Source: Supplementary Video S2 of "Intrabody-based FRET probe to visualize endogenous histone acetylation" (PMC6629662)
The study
The authors build a genetically encoded fluorescent probe for acetylation of histone H3 at lysine 9 (H3K9ac) and test it in cultured human cells. The probe is one protein: yellow YPet, an antibody fragment (scFv 19E5) against H3K9ac, cyan SeCFP and a short H3 tail. It has no added nuclear localisation signal. The yellow-to-cyan emission ratio under cyan excitation is used as the FRET index.

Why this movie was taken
It is one of two movies (S1 and S2) of live human osteosarcoma U2OS cells transiently expressing the probe and exposed to trichostatin A (TSA, 1 µM), a histone-deacetylase inhibitor. Imaging was by spinning-disk confocal, 100x objective, 405 nm excitation for the cyan and FRET channels, at 37 °C; the methods give one image every 10 min. The file has 19 frames, a single panel, and no printed clock or scale bar. The green-yellow display is not explained, nor how S2 differs from S1; whether TSA is already present in the first frame is not stated.

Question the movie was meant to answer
Do the distribution and the colour or brightness of the probe in nucleus and cytoplasm change over time with TSA, and if so how?

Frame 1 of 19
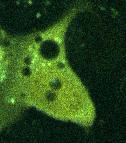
This U2OS cell has been made to express a probe whose antibody fragment recognises histone H3 acetylated at lysine 9. Acetyltransferases add that mark and deacetylases remove it continuously, so its level reflects a balance; TSA blocks the removal side, and H3K9ac should build up on chromatin. The probe has no nuclear import signal and, at roughly 80-90 kDa, probably crosses nuclear pores slowly. In earlier work, similar H3K9ac-binding antibody fragments moved toward the nucleus when acetylation rose, because bound molecules are held on chromatin. Binding may also change the probe's shape and therefore its FRET.

In this frame the probe fills the whole cell body and its processes, with no strong nuclear concentration, so most of it is probably unbound. The nucleus is probably the smooth, finely mottled area in the lower lobe, slightly different in hue from the cytoplasm around it. The two round bodies that exclude the probe there are likely nucleoli, which are poor in acetylated chromatin. The large empty sphere and smaller voids above them look like vacuoles or lipid droplets, and the bright specks may be lysosomes or clumped probe.

This may or may not be a true pre-drug state. The hue difference could reflect FRET, but the display is uncalibrated.

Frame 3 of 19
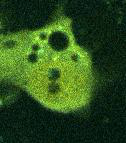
Over about 20 minutes at the stated interval, the cell changes shape far more than its probe changes place. The pointed lower lobe first shortens, then is drawn in to a smooth, rounded margin, while the flank beside the nucleus bulges outward and the upper process withdraws to a blunt stub. This probably reflects released adhesions and actomyosin contraction; U2OS cells remodel like this without drug, so it cannot be credited to TSA.

The nucleus now stands out more clearly as a rounded region with its own hue, and the two probe-poor bodies shift and turn together inside it, which supports calling them nucleoli. The vacuole-like voids stay beside it in much the same arrangement.

The probe remains abundant in the cytoplasm, with no convincing nuclear accumulation. The nuclear hue was already present at the start, and its clearer outline could come from rounding or a shifted optical section, so a rise in H3K9ac binding is not yet demonstrated.

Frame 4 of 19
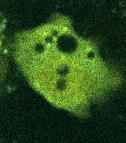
The cell pulls in its broad process on one side and spreads on the other, as a migrating cell does when its rear releases and a new front advances. In about 10 minutes the wide arm that ran out of view becomes a blunt margin, while the rounded flank beside the nucleus extends into a dim, soft-edged protrusion, with a smaller one at the lower end. The dimness probably means a thin, lamella-like sheet holding less probe in the optical section. Actin polymerisation at the front and actomyosin contraction at the rear are the likely drivers, but neither is labelled.

The two nucleoli and the largest void move together toward the advancing side, so the nucleus travels with the cell body; stage drift could add to this. The nucleus also comes about 15% closer to that void, and the clustered smaller voids swing part-way around it as a group while a lone one shifts toward the new front. They are therefore probably cytoplasmic compartments carried by the flow of the cell body as the arm empties.

The probe still fills the cytoplasm, and the nuclear hue is essentially unchanged. Shape is therefore changing without a detectable H3K9ac response.

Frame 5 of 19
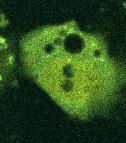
The cell continues to gather its upper and trailing cytoplasm while widening its thin front. The upper stub shrinks to a short point, and the gap between the two dim protrusions beside and below the nucleus fills in to make one broad, soft margin. This probably reflects continued actin-driven spreading at the front with contraction behind, although neither is labelled.

The nucleoli and voids shift together, but neighbouring cell material also comes further into view from the same side, so stage drift may explain more of the earlier "nuclear travel" than I allowed. The voids clustered beside the largest one draw slightly closer to it, and two of them fade, probably by leaving the optical section.

The nucleus has a slightly clearer border with the void-bearing cytoplasm, yet the cytoplasm still holds abundant probe. This could be an early FRET or binding change, but a small focus shift would look the same, so net nuclear accumulation in response to TSA is still not shown.

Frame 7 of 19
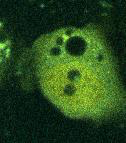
The balance of probe between nucleus and cytoplasm begins to tip toward the nucleus, the first hint of the shift expected if H3K9ac is rising and chromatin retains more of the antibody fragment. The cytoplasm around the voids dims while the nucleoplasm stays equally bright, taking the nuclear excess from about 10% to about 30% over 20 minutes, mostly in the last 10. The nucleus now stands out by brightness as well as hue. Its nucleoli do not deepen relative to the nucleoplasm, so so far the cytoplasm is losing signal and the chromatin is not visibly gaining it.

Focus and thickness could mimic part of this. The small voids that had faded are sharp again, which supports their having left the optical section and shows that the plane has shifted, and thinner cytoplasm would look dimmer. A lasting contrast would favour real redistribution; a separate FRET change cannot be read from this display.

The upper point has been absorbed. Faint material now touching the supposed trailing side runs on into the speckled neighbouring cell, so it is probably the neighbour's thin cytoplasm reaching this cell's flank, not a protrusion of its own.

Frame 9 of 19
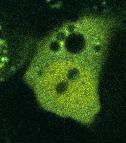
The cell reverses part of its spreading. The thin sheet beside the nucleus, which I had called the advancing front, withdraws over about 20 minutes to a steep, nearly straight edge. Meanwhile a broad lobe grows out beyond the largest void, and the opposite flank pushes out a blunt corner toward the neighbour's faint cytoplasm. Protrusions are therefore being exchanged around the cell rather than sustained in one direction, probably through local actin growth and contraction. The line joining the two nucleoli tilts by about 25 degrees, so the nucleus is probably rotating as the cell body is pulled.

The nucleus keeps its distinct hue and an excess of probe of roughly 20-35% over the cytoplasm, so the contrast has now lasted several images and survived a change of cell shape. Even the fairly bright new lobe and lower tip stay below the nucleus, which makes thinness alone a poorer explanation. The excess has not grown over these 20 minutes, however, and a fall in the background haze sharpens the border without any biology. This favours a real but small redistribution, as a modest rise in H3K9ac binding would give; much of the probe is still cytoplasmic.

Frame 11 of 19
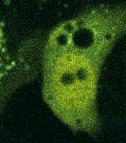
The cell is stretching along its long axis, and the nucleus is probably being reshaped with it. Over about 20 minutes the blunt corner on one flank withdraws to a smooth side, the lobe beyond the largest void extends out of view, and the opposite tip lengthens. Shared drift explains part of the displacement, but not these opposing changes. The nucleus becomes slightly narrower and longer, while its nucleoli swing by about 35 degrees until they lie nearly across the cell and sit closer together. This supports nuclear rotation, with squeezing or out-of-plane tilt; cytoskeletal forces are the likely cause.

The nuclear excess grows again, to about 40-50% over the cytoplasm, because the cytoplasm dims by roughly a tenth while the nucleoplasm holds its brightness. Retention of probe on newly acetylated H3K9 would do this if probe is drawn from the cytoplasm, but stretched, thinner cytoplasm predicts part of the same. The hue of each compartment hardly changes: a patch beside the smaller voids is only slightly shifted from the rest of the cytoplasm and does not reach the nuclear hue. The growing contrast is therefore mainly one of amount, and gives no clear sign of a new FRET change. Much of the probe remains cytoplasmic.

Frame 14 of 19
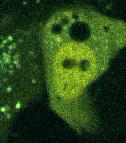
The nucleus now holds about 1.6 times the probe signal of the cytoplasm, which is what chromatin retention predicts if H3K9ac is building up under TSA. Over about 30 minutes the nucleoplasm brightens by roughly a tenth, mostly at the end, and its border sharpens; this time thinness explains the contrast less well. The largest void keeps its size, so the plane has probably changed little, yet the cytoplasm around it is clearly dimmer than the nucleus. A FRET rise could add to the YPet signal, but the nuclear hue stays the same, so more probe in the nucleus is the simpler reading; the display cannot settle it.

One nucleolus shows a faint interior with a cytoplasm-like hue, unlike the chromatin around it and unlike its partner. Unbound probe there would look like this, which would make hue follow binding, though an infolding of the nuclear envelope could do the same.

Meanwhile the nucleus closes its gap with the largest void and tapers at its far end, where the adjoining flank cuts inward and the lower process thins, probably through cortical contraction.

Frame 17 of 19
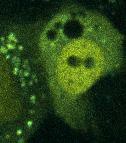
The nucleus keeps its excess of probe while the cytoplasm dims further, so the contrast has now outlasted a change in cell shape, as expected if chromatin is retaining the antibody fragment on rising H3K9ac. The nucleoplasm does not brighten over these 30 minutes; it dims by about 7%, and the cytoplasm loses nearly twice that fraction. Uniform bleaching would dim both alike, so it cannot by itself raise the contrast. Net import could drain the cytoplasm, but spreading into a thinner layer or a small focus change could contribute.

The nucleolus with the cytoplasm-like interior keeps that hue throughout, which favours a real probe-poor compartment holding mostly unbound probe. A neighbouring cell brings into view a smooth region of nucleus-like hue, probably its nucleus, beside speckled, differently hued cytoplasm. The hue difference is therefore probably not peculiar to this cell, although the neighbour gives no pre-drug baseline.

The extended lobe first retracts into a rounded flank, then its edge softens, and the lower process fades and loses its sharp corner. The nucleus becomes slightly shorter and broader and slides past the largest void, probably as the cytoskeletal forces that stretched it ease.

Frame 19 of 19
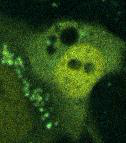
The cell ends with its strongest nuclear excess: over the last 20 minutes the nucleus goes from about 1.7 to nearly 1.9 times the cytoplasmic signal. The nucleoplasm stays steady while the cytoplasm keeps dimming, as it would if chromatin with raised H3K9ac holds its probe and the unbound pool shrinks. No plateau has been reached that would mark a new balance, and considerable probe is still cytoplasmic. The neighbour's nucleus, now further in view, is much dimmer yet has a similar hue, so hue probably reflects more than probe amount; FRET is a candidate, but the display remains uncalibrated.

The cell body keeps remodelling. Its margin beyond the largest void draws in, while the flank facing the neighbour spreads into a broad, probably thin sheet and the lower process lengthens again. The largest void looks slightly smaller and softer-edged, so thinning and a small focus shift probably account for part of this last cytoplasmic dimming. The smaller voids swing around the largest one toward the nucleus, probably carried by cytoskeletal flow.

Overall, the movie supports gradual nuclear enrichment, from about equal to nearly twofold and mainly through loss of signal from the cytoplasm. This is consistent with TSA; without an untreated control or known drug timing, it cannot prove the cause.

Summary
Acetyltransferases and deacetylases set the level of H3K9ac. TSA blocks deacetylases, so the mark should build up on chromatin and hold the probe's antibody fragment there. Without an import signal, the large probe probably enters the nucleus slowly.

At the start, the probe fills nucleus and cytoplasm equally, and the nucleus already differs slightly in hue. From 20 to 50 min, the cell retracts its processes and spreads elsewhere, with little redistribution of probe. The nuclear excess first shows clearly at about 60 min, at roughly 30%, holds to 80 min, then grows to about 1.6-fold by 130 min and nearly 1.9-fold by 180 min, with no plateau. Considerable probe stays cytoplasmic. Throughout, the cell exchanges protrusions and the nucleus appears to turn and change shape, probably under cytoskeletal forces. Times assume 10 min per frame from the first image, not from TSA addition.

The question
Partly. The probe's distribution changes from even at frame 1 to nearly twofold nuclear at frame 19. Nuclear brightness rises only about 10%, whereas cytoplasmic signal falls by almost half. Uniform bleaching would dim both compartments, and even the brightest, presumably thickest, cytoplasm follows the trend, so real redistribution is likely, with thinning and focus adding to it. In plant cells a similar H3K9ac antibody probe also brightened in the nucleus and darkened in the cytoplasm under TSA, while GFP alone did not shift (PMC5394682). The hue difference between nucleus and cytoplasm exists from frame 1 and grows only slightly; the nucleus looks clearer mainly because brightness diverges and background haze falls at frame 9. The display therefore cannot show a FRET rise, although the authors' title for S1 and S2 claims one. S1 also shows nuclear enrichment, in two nuclei, with the cytoplasm again losing most of the signal. It strengthens the pattern but is not a control, so with unknown drug timing these movies are consistent with a TSA effect without proving it.

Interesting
One nucleolus keeps a cytoplasm-like interior hue, on average, from frame 1, before the nuclear excess appears, while its partner matches the chromatin or exceeds it. It may hold unbound probe, making it an internal reference for binding, or be an envelope infolding. Confidence is moderate, because nucleolar signal is low; z-stacks with nucleolar and lamin markers, plus a non-binding probe, would test it.

The nucleoli first tilt by about 25 degrees one way, up to 40 min, then swing back through roughly a quarter turn by 130 min. I am fairly confident of the turn, less of whether it is in-plane rotation or tilt. Labelled chromatin in 3D, with and without dynein or actomyosin inhibitors, would separate these and show whether TSA matters.

The neighbour's cytoplasm contains bright specks whose hue differs from its dim nucleus. Specks also appear in dark areas outside any visibly probe-filled cell, here and in S1, so autofluorescence or debris is a strong candidate; lysosomes where acidity quenches YPet more than SeCFP, or clumped probe, remain possible. Confidence in any one is low; LysoTracker, bafilomycin and untransfected cells would distinguish them.

